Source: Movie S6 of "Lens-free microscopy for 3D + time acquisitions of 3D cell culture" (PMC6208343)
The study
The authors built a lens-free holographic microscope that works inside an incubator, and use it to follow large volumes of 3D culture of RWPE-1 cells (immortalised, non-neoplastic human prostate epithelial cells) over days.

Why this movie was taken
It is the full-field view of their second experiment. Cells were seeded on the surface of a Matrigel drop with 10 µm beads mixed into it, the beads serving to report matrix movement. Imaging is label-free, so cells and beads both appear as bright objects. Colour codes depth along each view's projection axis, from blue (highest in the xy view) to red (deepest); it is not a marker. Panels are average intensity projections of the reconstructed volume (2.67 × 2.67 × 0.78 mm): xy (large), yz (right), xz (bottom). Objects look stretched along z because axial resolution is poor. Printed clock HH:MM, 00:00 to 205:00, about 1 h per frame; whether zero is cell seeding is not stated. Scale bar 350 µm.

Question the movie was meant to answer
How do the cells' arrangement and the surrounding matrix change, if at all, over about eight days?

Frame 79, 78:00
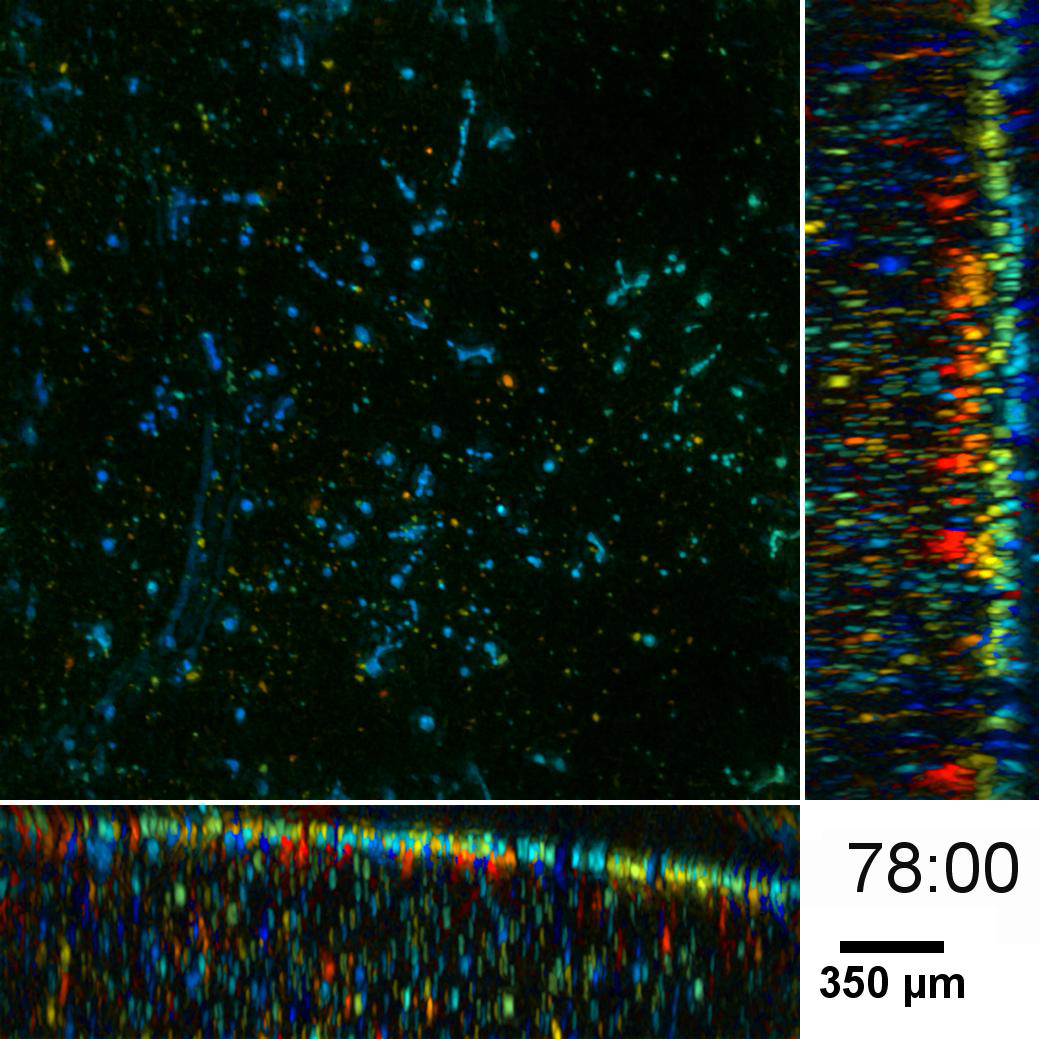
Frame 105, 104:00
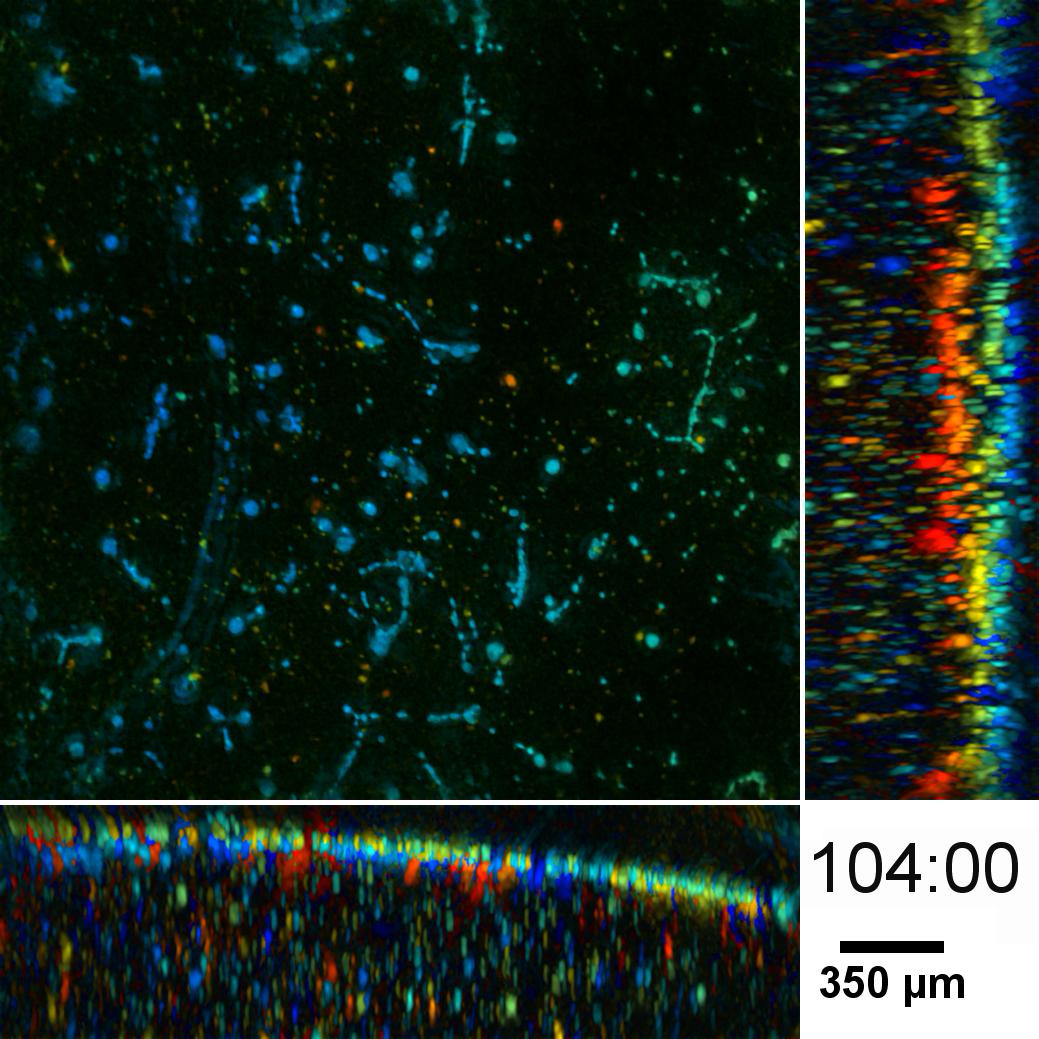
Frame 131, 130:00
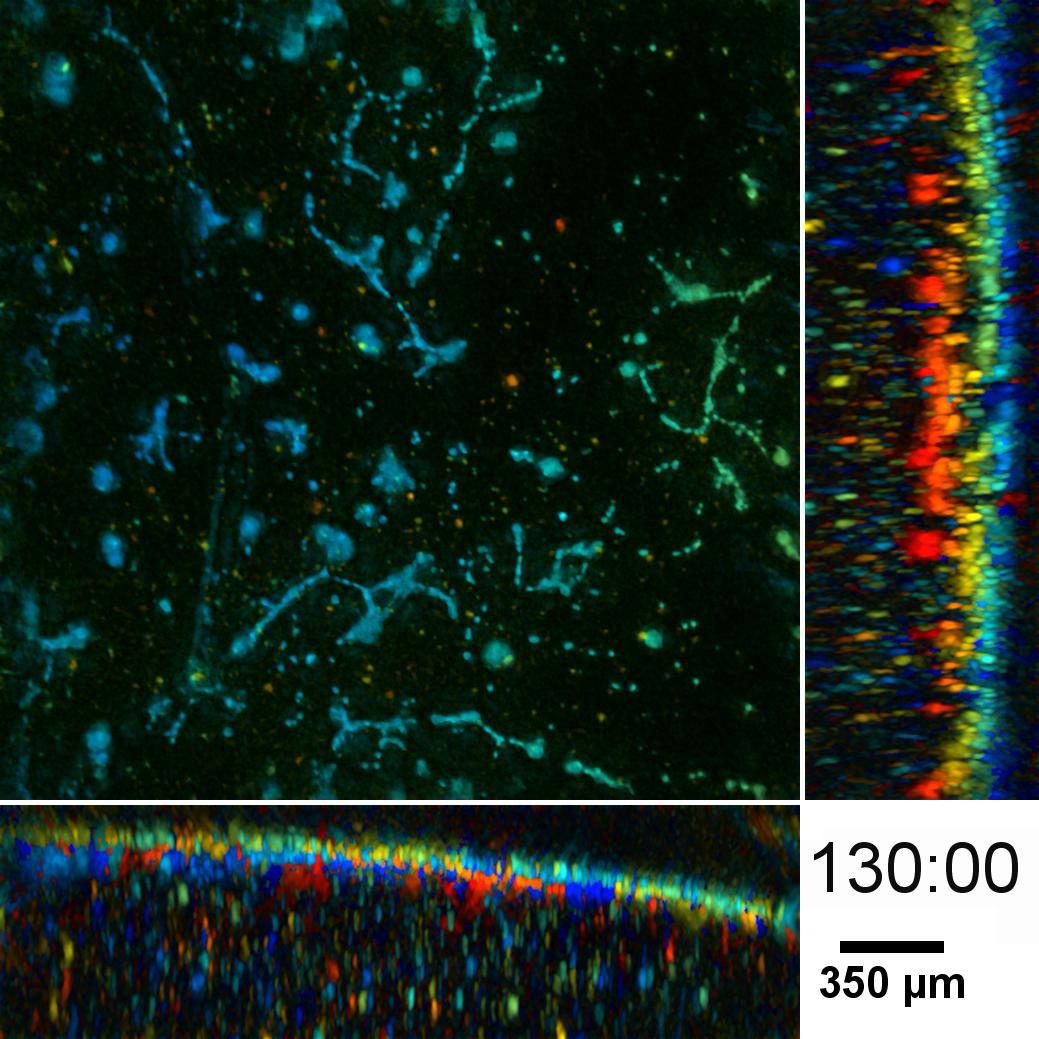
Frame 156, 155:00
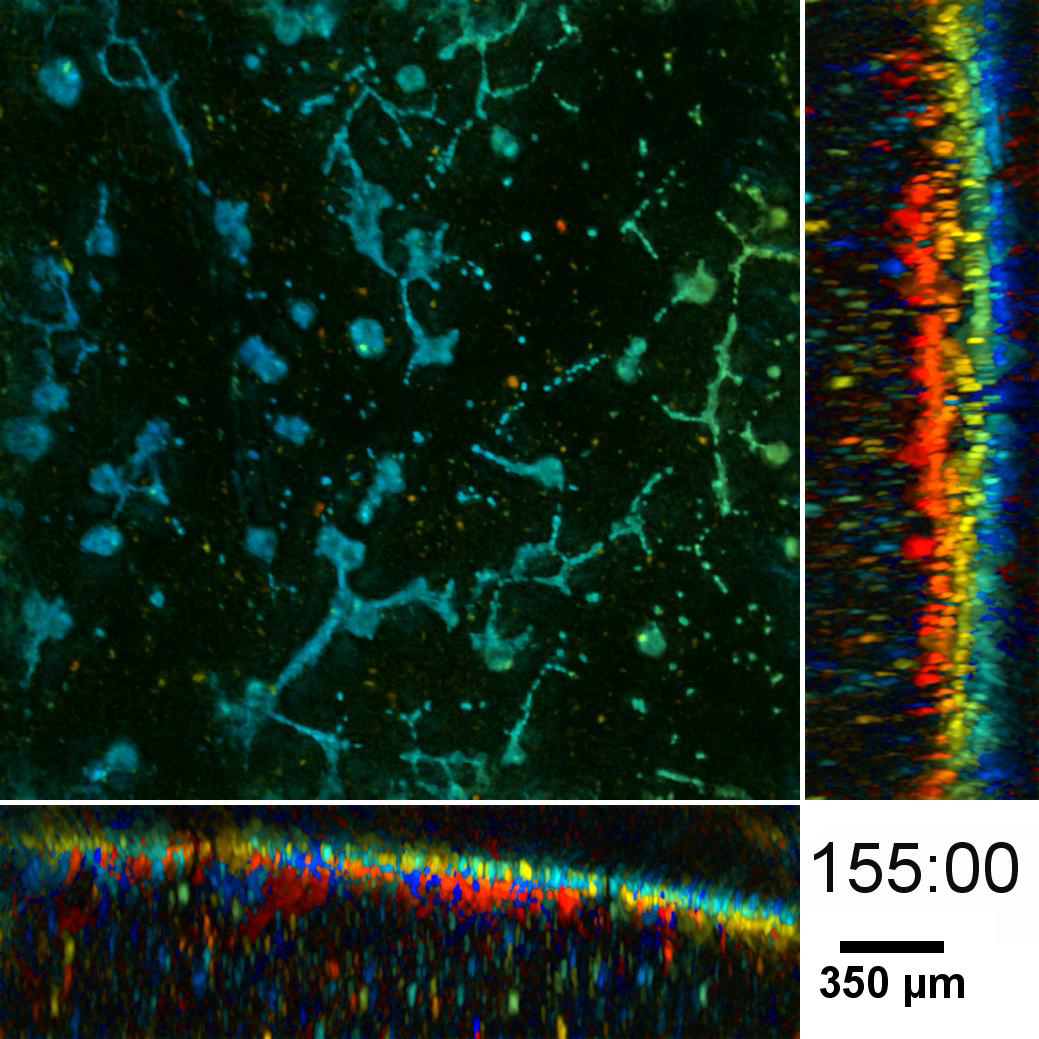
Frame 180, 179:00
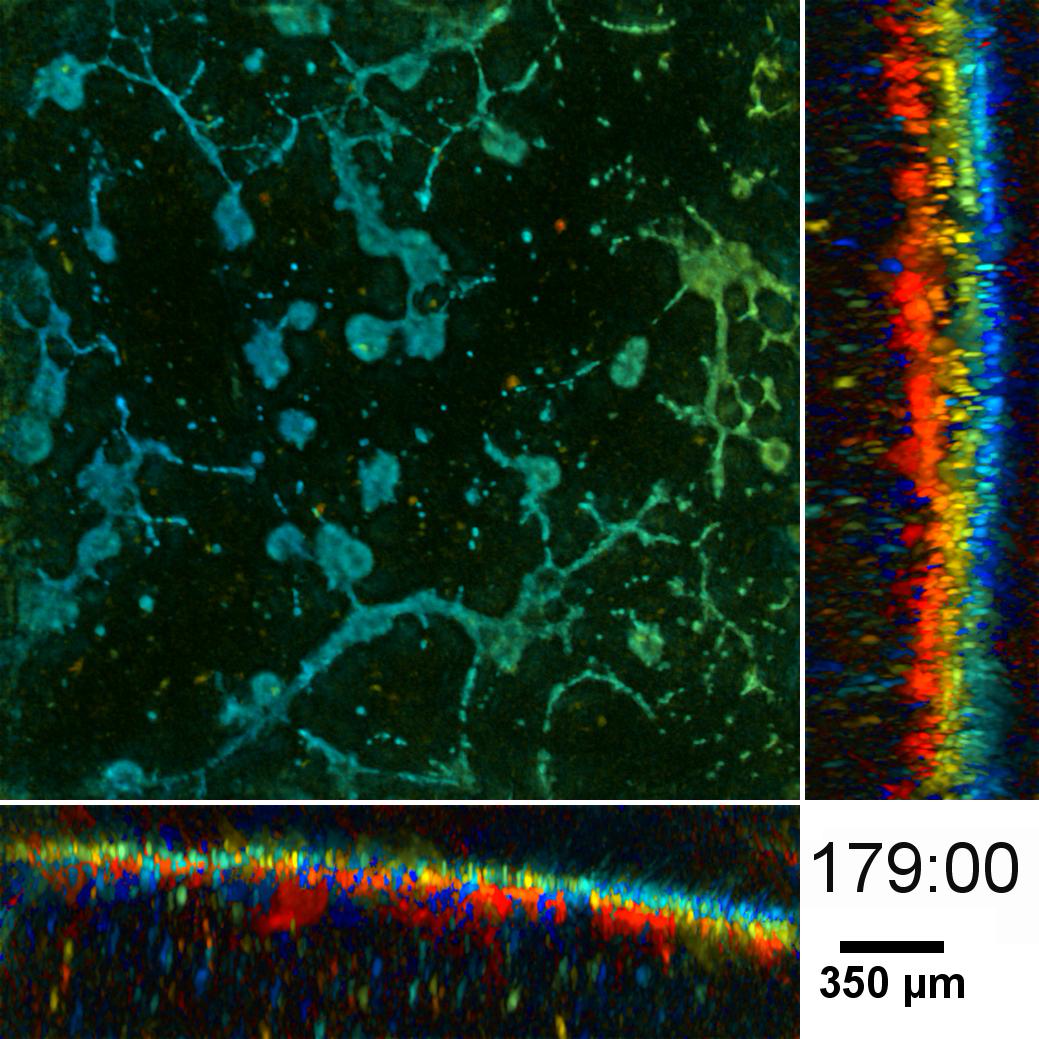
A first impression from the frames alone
Abrupt, shared inward movement at the crease's lower end, with little movement deeper in the gel. Seen: after days of slow change, a cord tip and round bodies on different sides approach one cluster within about 6 h (notes: about 90-180 µm). Bodies farther left stay put, nearby deep probable beads move only several micrometres, and the crease almost vanishes soon after. The authors caption a clip of this site as matrix deformation by traction, so traction itself is not new. The suddenness, the choice of the crease end and the shallow-deep decoupling are less explained. Inference: cells may have contracted past a threshold and sheared a softened surface layer. Alternatively, a strained fold held by the cluster may have released and snapped flat, carrying bodies with it, so that stored gel stress supplied much of the motion.

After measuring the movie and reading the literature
Cell cluster suddenly pulls in the gel surface
In one event lasting several hours, a small group of prostate cells at the end of an old fold in the gel drew in surrounding cells and gel and sank, as the authors already reported; a feature they do not describe is that gel to the upper left hardly joined in.

Cause is untested: this movie has no inhibitor, ablation or cell-free gel, and the event is one of one. What is seen is clear. Prostate epithelial cells on a Matrigel drop join into a network that partly collapses. At the lower end of a fold present from the first frame, a small cluster draws its surroundings in from frames 129-130 (128-129 h). Shallow objects 130-400 um away had not moved inward by frame 128 and had moved a median 45 um by frame 134. Of bead-like objects within 400 um, 21 of 33 moved in, against 9 of 33 in the four hours before. Deep objects near the cluster moved a few micrometres, but there are only three or four of them, and eight deep ones farther away did move 6-7 um.

Two causes were offered. If a strained fold had snapped flat, objects beside it should move across it; 2 of 58 did, while 44 of 58 moved towards the cluster and 46 of 58 along the fold, directions that nearly coincide there. The lowest part of the fold is lost at about onset, too close to order; its middle goes 6-8 frames later, and its upper part is still visible at frame 160. The site also sinks below its neighbours. I infer a contracting cluster pulling the surface in and down. Local release of stored stress remains possible, and the suddenness is unexplained. In MDCK cells on Matrigel a Rho-kinase inhibitor slowed similar bead motion about tenfold.

The source paper already reports this event in text, Fig. 6d,e and Movie S9. Its Fig. 5 stops at 120 h, before the pull, and the fold is not discussed.

One feature is not described there. At matched distance, 3 of 14 bead-like objects to the upper left moved in, against 8 of 9 to the upper right, with no such difference beforehand. The fold could be shielding its far side. Against this, 23 of 28 objects just left of the fold still moved, the right also has a weak sector, some narrower comparisons include zero, and the cords that could carry tension lie on the right. The other culture has a fold lined by cells and I found no such pull there; its late jump falls at a medium change.

The deciding test is to track beads in raw volumes on both sides of several folds, with and without a myosin inhibitor. The main event is real and already published; the shielding is a weak lead.

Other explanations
1. Strained fold snapping flat: about 10%. For: the raised bump flattens at 128-131 h and the lowest crease goes at about onset. Against: 2 of 58 objects beside the crease move across it, separate crease lines persist at y=460 and the middle fades after the displacement. Local release of stored stress is not excluded. 2. Cells crawling in, as the whole account: about 5%. For: cells shuttle along strands there, and the shallow class moves in both directions beforehand. Against: 21 of 33 bead-like objects within 400 um move in, against 9 of 33 beforehand, though colour and size cannot prove each one is a bead. 3. Artefact (registration, handling): under 3%. Whole-field jumps at frames 14-15, 112-113, 179-180, but frames 129-133 show a local convergent field. A handling disturbance about 17 h earlier as trigger is untested. 4. Sheared softened surface layer: compatible with the best explanation and not tested; decay with depth is expected of any surface load.

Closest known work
Nearest: PMC6208343 (opened; the source), which reports this very event; left as new are only the onset curve, the order of crease loss and the upper-left shadow. Nearest outside it: PMC4571640 (opened passages), MDCK cells on Matrigel pull embedded latex beads toward cell masses and deform the gel surface, and Y-27632 made median bead velocity about 10 times slower; same kind of process, followed over 24 h, no crease or cluster collapse in the passages read. PMC11118126 (opened passages): smooth-muscle cells on Matrigel with collagen branch through traction carried by the gel; no cluster collapse or fold in those passages. PMC3972096 (opened, no matching passages). PMC10008632 and PMC9915997 (title and opening only, so leads, not tests): contractile collapse of smooth-muscle sheets into clusters; cell tension wrinkling a basement membrane.

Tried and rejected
Straight-line ridge fit for the crease: jumped to cords and cell bodies, so kymographs were used. Convergence fit on unfiltered tracks gave (589,281), off the cluster; a neighbour-consistency filter moved three of four fits (shallow 129-133, mid 128-136, mid 129-133) to the cluster's column, the last at (630,197), while shallow 128-136 stayed off at (633,296). Whole-movie scan ranked frame 130 thirteenth, behind global jumps and late-collapse frames: the strongest step of frames 120-149, not unique in the movie. The first permutation test of left against right treated neighbours as independent and did not match distance; replaced by matched, tile-resampled tests. Linking in the second experiment found only the medium-change jump among late frames.

